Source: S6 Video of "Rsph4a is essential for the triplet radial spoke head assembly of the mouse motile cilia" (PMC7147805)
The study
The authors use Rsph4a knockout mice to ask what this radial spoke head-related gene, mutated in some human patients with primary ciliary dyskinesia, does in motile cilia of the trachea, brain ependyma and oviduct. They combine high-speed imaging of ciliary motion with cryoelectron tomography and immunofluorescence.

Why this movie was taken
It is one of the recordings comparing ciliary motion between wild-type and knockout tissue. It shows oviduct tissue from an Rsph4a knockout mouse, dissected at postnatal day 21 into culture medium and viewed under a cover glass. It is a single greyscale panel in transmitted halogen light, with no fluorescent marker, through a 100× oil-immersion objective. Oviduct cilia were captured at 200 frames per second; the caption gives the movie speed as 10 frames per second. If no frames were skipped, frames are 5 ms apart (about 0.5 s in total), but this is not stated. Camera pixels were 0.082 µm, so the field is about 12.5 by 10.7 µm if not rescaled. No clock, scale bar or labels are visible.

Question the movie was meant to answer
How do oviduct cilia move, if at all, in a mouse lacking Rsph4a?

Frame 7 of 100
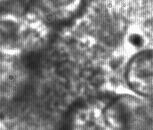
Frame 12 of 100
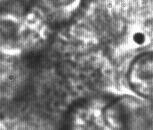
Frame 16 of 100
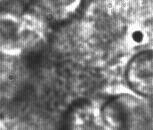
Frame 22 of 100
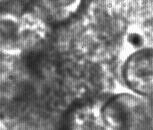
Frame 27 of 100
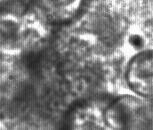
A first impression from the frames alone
The dense body itself follows a narrow closed loop, in the same anticlockwise sense as the ciliary texture. The notes mostly treat the dense body as moving away from the main bulge and back. At similar distances from the bulge, its outward and return paths differ. It goes out displaced away from the patch (frames 9-12, 29-32, 50, 71, 90-91) and returns nearer the patch (frames 22, 43, 80, 100), with paths roughly 0.1-0.2 µm apart by eye. It therefore runs away from the patch, then away from the bulge, then back on the patch side, which is anticlockwise in this view. A single compact object that loops every cycle is better evidence for rotating drive than texture in which no tip can be followed. A one-dimensional push with elastic return in viscous fluid would tend to retrace its path. Two out-of-phase pushes, or the lopsided blur on return, could also open the loop.

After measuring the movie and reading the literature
Speck beside mutant oviduct cilia traces narrow loops
One dark speck beside the beating cilia of a mutant mouse oviduct moves up and down about ten times a second (if no frames were dropped) and returns by a slightly different path in 3 of 4 complete cycles, but this does not show that the cilia rotate, because the direction of the loop reverses when it is measured against the cell next to it.

In this film of oviduct tissue from a mouse lacking Rsph4a, a dark, compact body sits in a bright gap between a beating ciliary bulge and a round cell. The first reader saw it go out and return by different paths and took this as evidence that the cilia drive it in a circle.

First, what counts against that. The loop is open in 3 of 4 complete cycles, not all; around frames 46-64 the body retraces its path. The requested subtraction of a cell border came out against the claim: the neighbouring cell itself rocks, and relative to it the loop is clockwise in 4 of 4 cycles. Relative to the lower cell the sign is mixed. And in the wild-type trachea movie, where the authors report planar beating, a bright sphere also goes out and comes back by separate paths, up to 2.9 pixels apart, in the one incompletely closed cycle it makes.

What is seen is still real. Outlines, centroid and darkest core agree on a swing of 9-10 by about 3.5 pixels every 19.7 frames. In the image frame, the open cycles enclose about 4-7 square pixels, anticlockwise, against about 0.3 expected from jitter on a retraced path. The body leaves focus as it descends. The loop persists in sharp frames and when edges are followed, although controlling for sharpness leaves a smaller average opening. It is thus mainly not a blur artefact, but it is a flat view of a path in depth.

What is untested is the cause. The body's upward peak follows the cell's rightward displacement by a quarter to a third of a cycle in 9 of 9 overlapping windows. That fits an anticlockwise sweep, a wave of planar strokes passing round the bulge, or a body coupled to the rocking cell. Free beads and tracked cilium tips would be needed, and none exist here: a search that finds this body and the wild-type sphere found no comparable moving body in the three other knockout movies opened.

The source paper already reports anticlockwise rotation in 27% of 52 knockout oviduct cells and draws a loop over the cilia in what appears to be this field; the text read does not mention the body. Bead studies describe wavy, oscillating paths close to cilia. What remains new is one body with a small loop.

Conclusion: a genuine but small hysteresis loop in one object, probably from two out-of-phase pushes. It is compatible with the reported rotation and does not test it.

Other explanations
1. Rotating cilia stir the body. For: image-frame sign in 3 of 4 complete cycles; cell-then-body timing in 9 of 9 windows; the authors score this movie as rotation. Against: cycle 3; frame-dependent sign; S1 sphere. About 0.45.
2. Wave of planar or small-amplitude strokes round the bulge. For: gives the same phase order; the paper reports small-amplitude beating in 73% of 52 knockout oviduct cells. Against: the authors chose this movie as rotation; the phase map of the texture gave no readable order either way. About 0.25.
3. Coupling to the rocking round cell. For: same period, adjacent, 1.4-1.5 px sideways amplitude. Against: the body's sideways motion correlates weakly with the cell's (r = 0.28), and its long-axis motion is larger. About 0.2, and may combine with 1 or 2.
4. Focus, blur or flat projection of a path in depth. For: focus varies strongly along the path, and controlling for it leaves a smaller average opening. Against: loop persists in sharp frames and with edges. About 0.09.
5. Camera drift. Against: lower-left tissue moves only 0.02-0.08 px at this period. About 0.01.

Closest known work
Nearest: PMC7147805 (source, opened): same movie, anticlockwise rotation of the cilia reported. Left as new: only that one body beside them makes a small loop. PMC5510807 and PMC5510810 (both opened in passages): beads near beating human nasal cilia tracked and modelled; the model has elliptical tip paths in a metachronal wave and wavy bead paths close to the cilia, so oscillating near-cilia particles are expected; they differ in being freely carried, and no loop sign is used. PMC12541429 (opened in passages): loss of Efcab10 or Ak8 turns planar beating into rotation in mouse ependymal cilia; other genes and tissue, no particle in the passages read. PMC6197291 (abstract only, not opened): a bead fixed to a single tracheal cilium tip has discrete effective and recovery paths, so an open path also arises from normal asymmetric beating; the bead is on the cilium, not beside it.

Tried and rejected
Blur as main cause: rejected, with the loop reduced on average when sharpness is controlled. Camera motion: rejected. Sequence of border pushes round the bulge (lower, right, upper cell) looked like rotation, but dedicated edge tracking failed at the lower, upper and left borders, and only the left and upper-left edge of the right cell tracked cleanly; not claimed. Phase map of the ciliary texture: no readable circular order. Threshold 120 merged with the neighbouring cell and was dropped. My first dust controls were poor: the main-movie dust patch (sd 0.2-0.3 px) was tracked with its moving surroundings, and the S1 dust window included the passing sphere; S7 dust is the valid control. Search for matching bodies in S2, S4, S5, S7: none.

